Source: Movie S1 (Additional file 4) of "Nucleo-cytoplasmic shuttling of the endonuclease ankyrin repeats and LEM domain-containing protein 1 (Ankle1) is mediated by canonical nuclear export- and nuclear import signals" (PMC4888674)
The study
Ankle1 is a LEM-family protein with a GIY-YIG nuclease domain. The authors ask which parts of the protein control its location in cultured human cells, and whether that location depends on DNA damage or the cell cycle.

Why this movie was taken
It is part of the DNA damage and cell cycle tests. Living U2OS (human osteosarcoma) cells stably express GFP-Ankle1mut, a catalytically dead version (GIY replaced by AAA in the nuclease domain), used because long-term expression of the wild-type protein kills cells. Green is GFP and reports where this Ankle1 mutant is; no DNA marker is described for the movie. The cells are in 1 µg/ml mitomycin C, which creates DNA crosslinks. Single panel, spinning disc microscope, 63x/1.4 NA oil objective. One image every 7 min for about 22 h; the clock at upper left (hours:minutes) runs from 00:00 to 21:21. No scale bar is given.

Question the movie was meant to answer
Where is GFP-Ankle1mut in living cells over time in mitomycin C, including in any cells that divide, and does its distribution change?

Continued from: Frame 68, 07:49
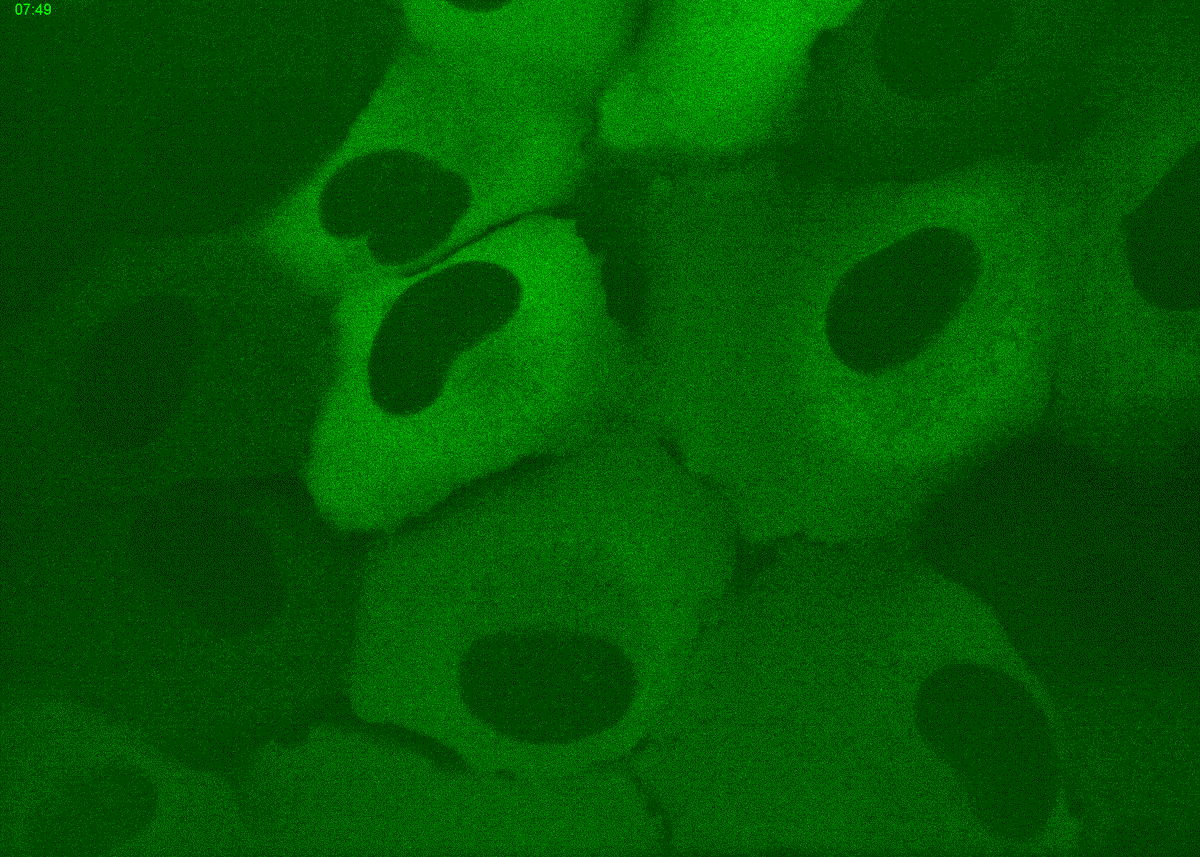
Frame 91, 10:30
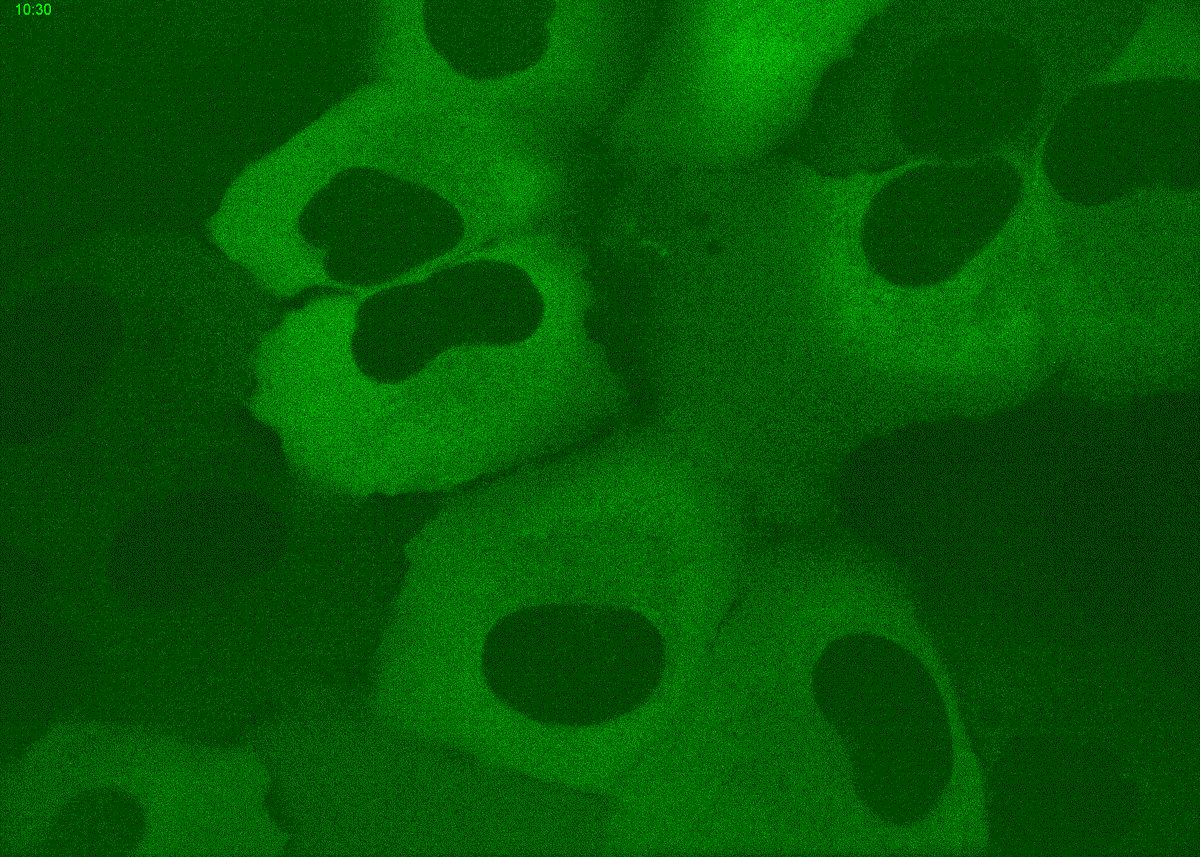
GFP-Ankle1mut is still kept out of the nucleus after 10.5 h in mitomycin C, including in both daughters about 7 h after they divided. The large neighbour tests this at 08:17, when its sheet facing the daughters lets go within 7 minutes. The recoil looks real: its nucleus and the lower central cell's jump away from the opening by about six times their usual step, while distant cells hold still and stay sharp. A failed adhesion or contact under actomyosin tension is the likely cause. GFP specks left in the emptied area may be membrane remnants, and the sheet creeps back by about 08:45, as expected of actin-driven re-spreading.

GFP patches cross the neighbour's nucleus at 08:17 and clear by 08:45. The recoiling cell body probably tilts the nucleus so that the section grazes its curved surface; a burst of import or envelope rupture is less likely.

The daughters remain side by side while both extend away from the large neighbour. The lower daughter's nucleus shows a lobe from about 08:24 and becomes a bent dumbbell by 10:30, perhaps squeezed as the cell reshapes, yet no GFP enters. The upper nucleus keeps its cleft. One or two faint specks persist at the same end of the lower central cell's nucleus, more like a stable envelope infolding than spreading damage foci. No tracked cell enters mitosis.

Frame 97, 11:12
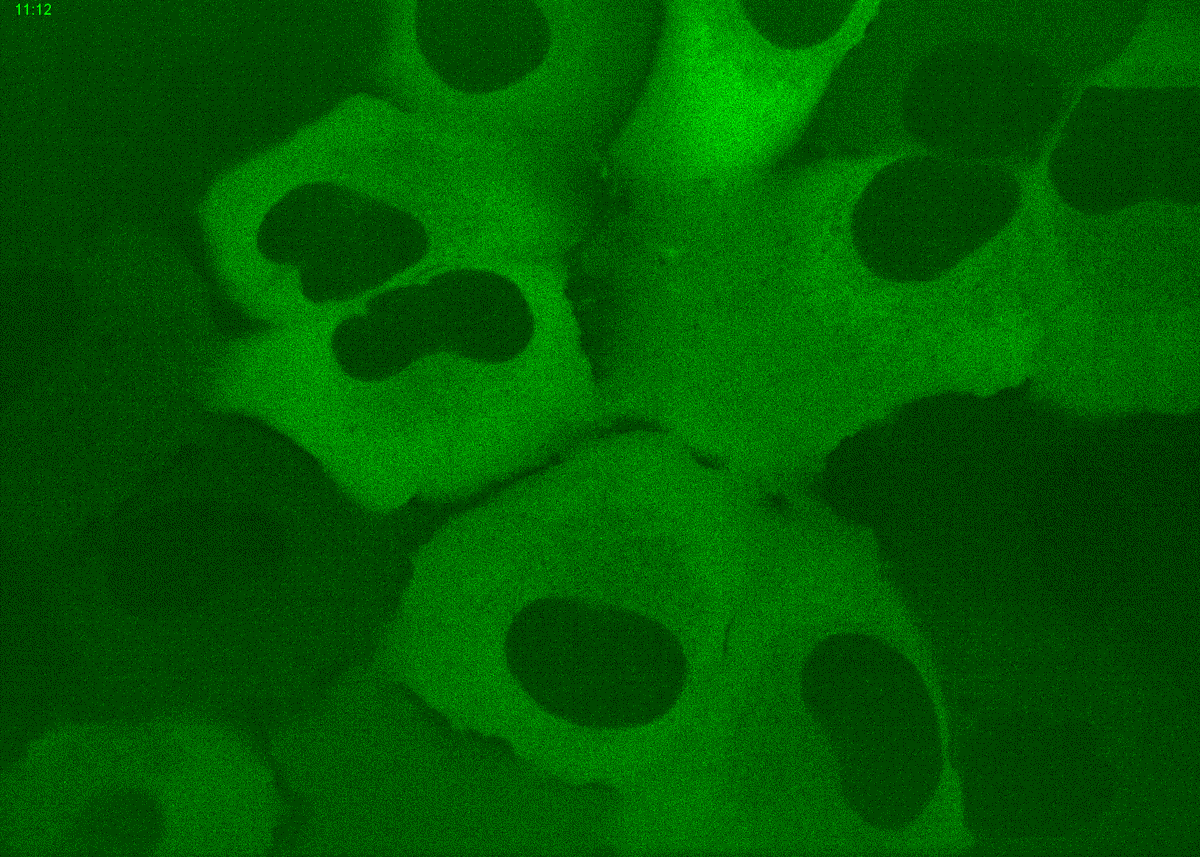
GFP-Ankle1mut remains cytoplasmic after more than 11 h in mitomycin C, even in the very bright cell at the upper edge. Its nucleus moves into view from about 10:51 and proves as GFP-free as the others, so high expression does not overwhelm exclusion.

Both daughters move away from the large neighbour. Their far margins advance, the lower daughter's near margin draws back, and a GFP-poor gap widens there. Their nuclei follow, the upper one farther, as expected if actin protrusion and rear contraction carry the cells along. The lower nucleus stays bent and gains a small notch, while the upper keeps its cleft; neither leaks.

The neighbour's thin lamella seems to fill with GFP around 10:58, but margins sharpen across several cells then, so a lower optical section is likelier than protein redistribution. The faint specks persist near its contact with the daughters, so they may be membrane folds or contact remnants rather than vesicles. No tracked cell enters mitosis.

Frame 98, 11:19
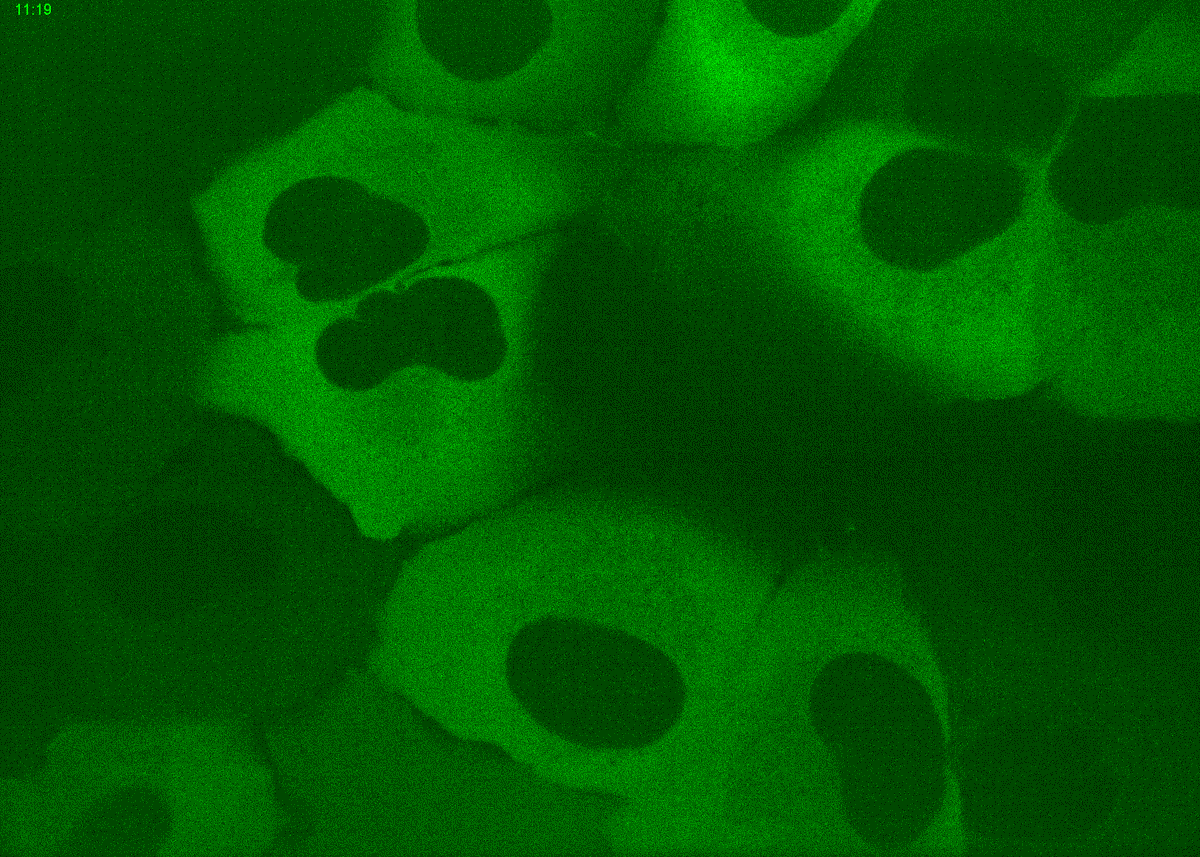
The large neighbour's broad thin lamella lets go and pulls back within 7 minutes. The nuclei bordering the opening recoil with it: the lower daughter's and both lower cells' move outward by about four times their usual step, and the neighbour's shifts the opposite way. Distant cells neither move nor lose their sharp outlines, so this is a local mechanical event and not a change of optical plane. An attachment to the substrate or to neighbouring cells probably failed under actomyosin tension, releasing tension that the group had shared. The soft, graded edges now facing the emptied area fit margins that have thickened as they recoiled, and specks near the lower edge may be membrane left behind. A similar release at 08:17 suggests that this contact is repeatedly strained.

GFP-Ankle1mut stays out of the nuclei throughout. The neighbour's GFP looks brighter around its nucleus, as expected when a spread sheet gathers into thicker cytoplasm, yet none enters. The lower daughter's nucleus is pushed into deeper indentations without leaking, so the envelope barrier survives a sudden mechanical jolt. No tracked cell enters mitosis.

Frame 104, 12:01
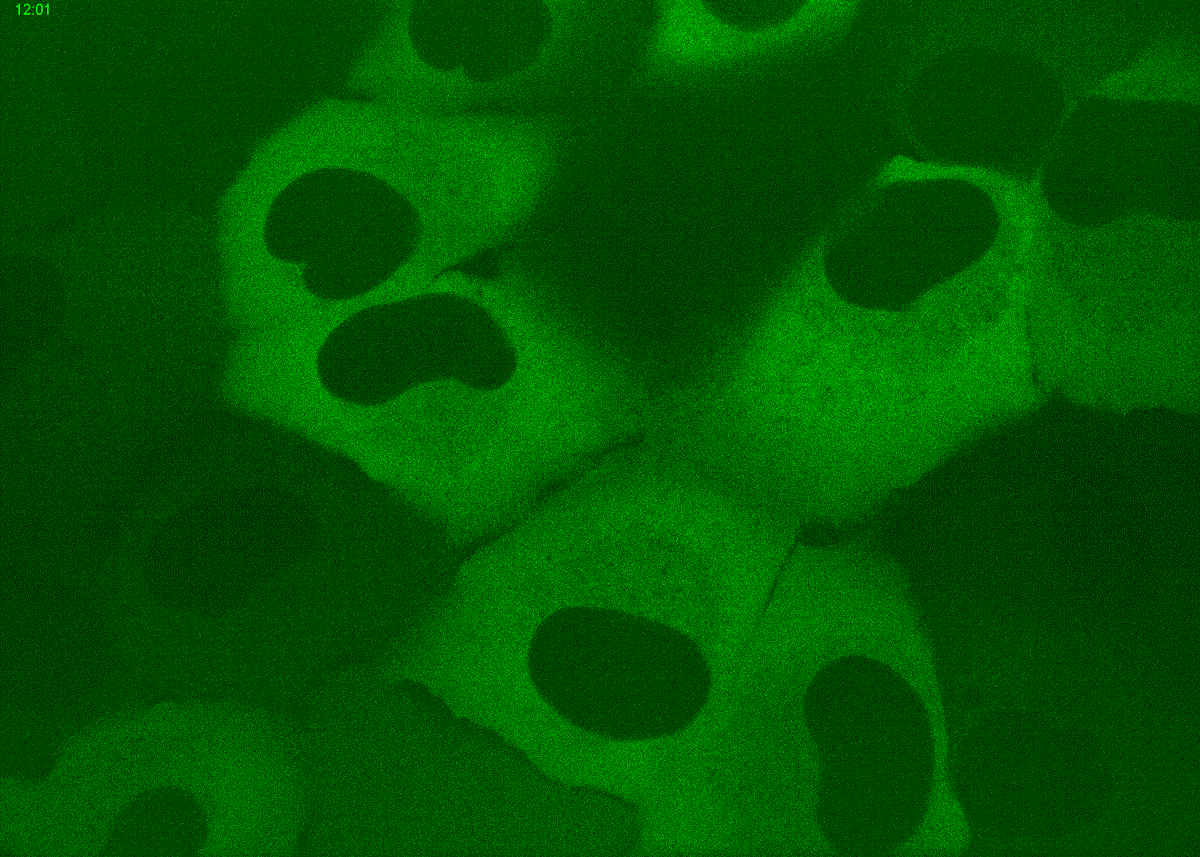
The large neighbour regains its thin lamella gradually between 11:26 and 11:54, filling the space beside the daughters and meeting the lower central cell, probably by actin protrusion and new adhesion. Its upper part then vanishes within 7 minutes, a second release like that at 11:19. The contrast in speed fits the mechanics: stored tension can recoil a sheet at once, whereas re-spreading took about half an hour. The second release is asymmetric. The neighbour's lower side turns thick and bright, its nucleus tilts and jumps that way by about six times its usual step, and the very bright cell shifts in the opposite direction, while distant cells stay sharp and still. Probably an upper attachment gave way, actomyosin tension pulled the edge in, and the cell body flowed toward the side still held.

GFP-Ankle1mut remains outside every clear nucleus after 12 h in mitomycin C. The lower daughter's nucleus smooths from a bumpy dumbbell into a kidney shape, so its indentations were reversible, as cytoskeletal squeezing would predict. The upper-edge cell's nucleus gains one notch, too little to call mitotic entry.

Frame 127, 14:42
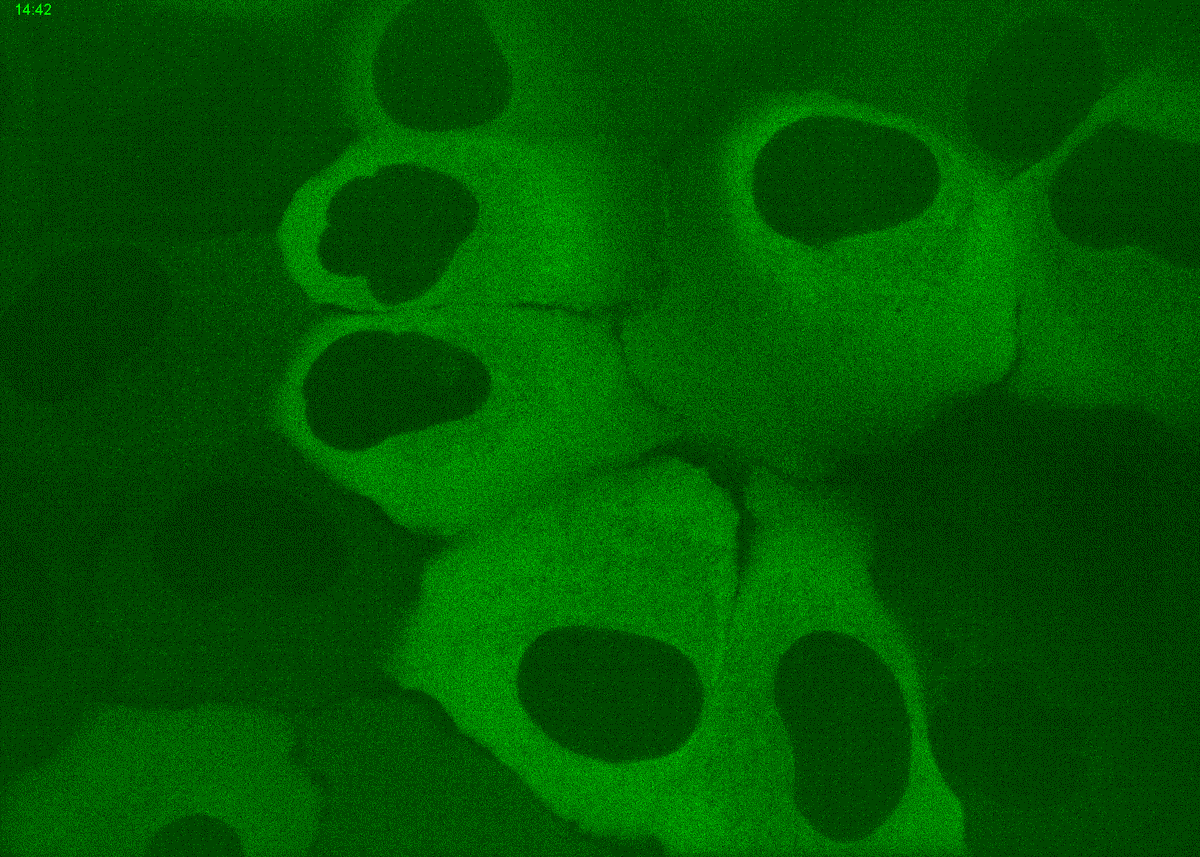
GFP-Ankle1mut stays cytoplasmic through 14 h 42 min in mitomycin C, including in both daughters about 11 h after division, when crosslinks have had ample time to meet replication forks in any cell that entered S phase.

The large neighbour re-covers the emptied area. By 12:29 its thin sheet again borders the lower daughter, and by 13:46 it meets both daughters. Its nucleus shifts steadily back toward the side that retracted. Focus still changes how bright the sheet looks, but this nuclear movement suggests real re-spreading, probably by actin protrusion and new adhesion. The 12:01 retraction was therefore temporary.

Both daughters draw in their far margins, reversing their earlier advance. The upper daughter's nucleus moves toward the neighbour and gains several notches, becoming clearly lobed without leaking. Cytoskeletal squeezing of an already clefted envelope is likely; a damage effect is possible. The upper-edge cell's notch smooths away without mitosis, so it was ordinary interphase deformation.

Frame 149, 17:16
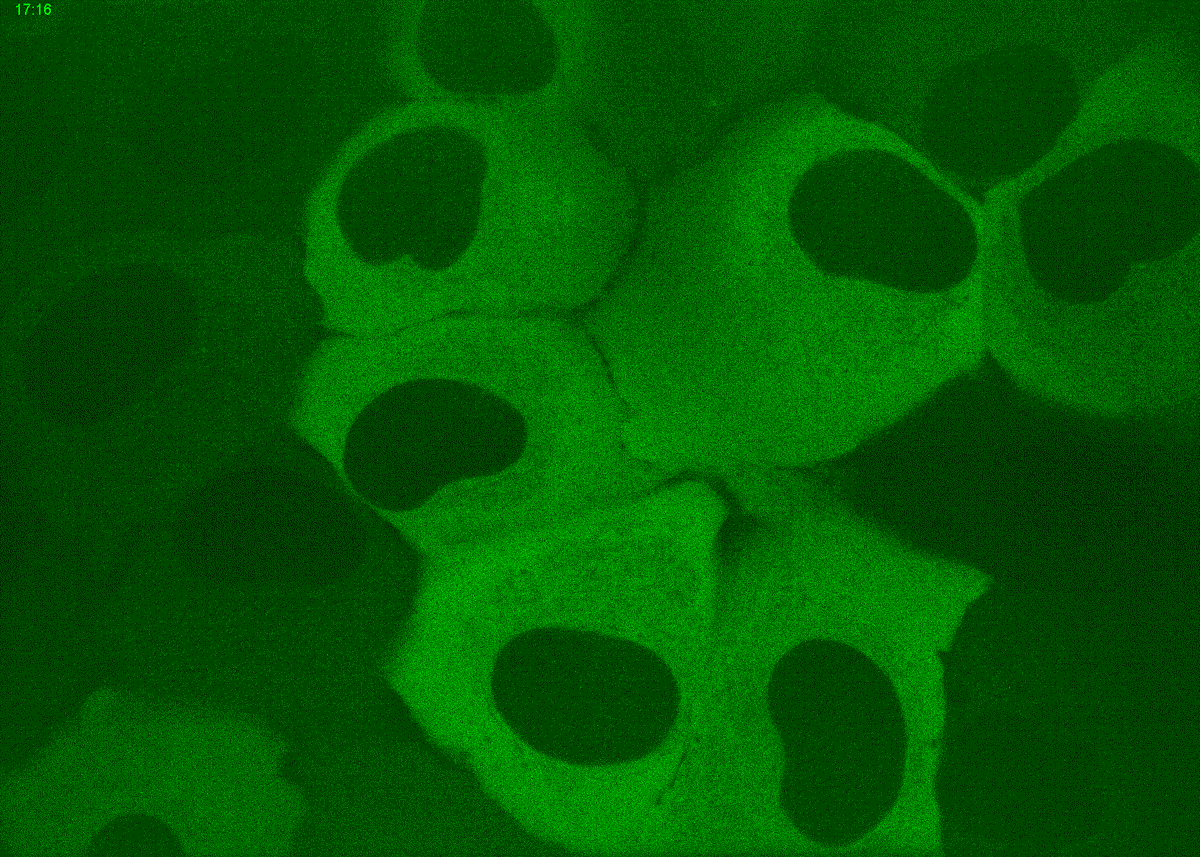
GFP-Ankle1mut stays cytoplasmic after more than 17 h in mitomycin C, and both daughters, over 13 h past division, still exclude it from their nuclei. The upper daughter's lobed nucleus smooths most of its small notches by about 15:10, leaving one deep, GFP-filled cleft. Such quick reversal favours cytoskeletal squeezing over lasting damage, whereas the cleft may date from uneven envelope reassembly after mitosis. The lower nucleus becomes kidney-shaped without leaking.

The cells also break and rebuild contacts. At 15:17 the large neighbour loses the sheet that bordered both daughters within 7 minutes, and both daughter nuclei recoil away from it by about three times their usual step, while distant cells stay still and sharp. The sheet creeps back by about 16:00 and the daughters' facing margins become shorter and rounder. At 16:34 it happens again lower down: the neighbour and the lower-right cell lose their joined tips, the lower central cell recoils, and the opening refills by about 17:02. Repeated fast release and slow return suggest contacts held under actomyosin tension. The neighbour's nucleus tilts toward its opposite contact, which straightens as the adjoining cell's nucleus approaches and becomes more lobed. From about 16:27 the lower-right cell pushes an angular lamella into the GFP-poor area. No tracked cell enters mitosis, and no nuclear foci appear.

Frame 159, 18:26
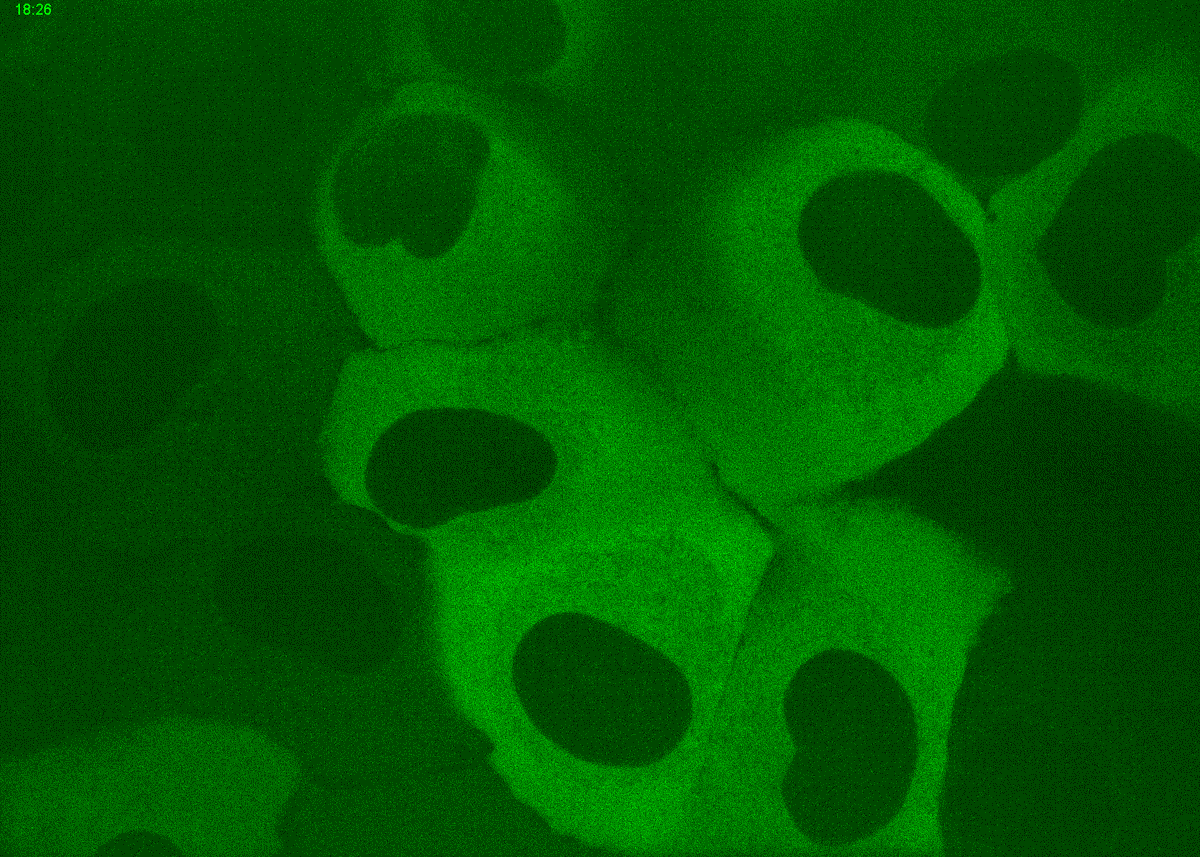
GFP-Ankle1mut stays cytoplasmic past 18 h in mitomycin C while the cells rearrange around the lower daughter. This daughter moves toward the gap between the large neighbour and the lower central cell: its far margin draws in, its nucleus follows, and its border with the neighbour lengthens into a straight diagonal line. Protrusion at that side with contraction behind probably drives the move, and tension along the shared border could straighten it. The kidney-shaped nucleus becomes more oval without leaking, whereas the lower-right cell's nuclear indentation sharpens into a notch, so envelope shape is changing independently in different cells.

From about 18:05 the upper daughter's nucleus looks hazier as its neighbour-facing margin softens. The upper-edge nucleus loses contrast too, while the lower daughter's stays dark. An uneven focal shift therefore explains the haze better than import triggered by damage, although focus returning is needed to confirm this. No tracked cell enters mitosis, and no nuclear foci appear.

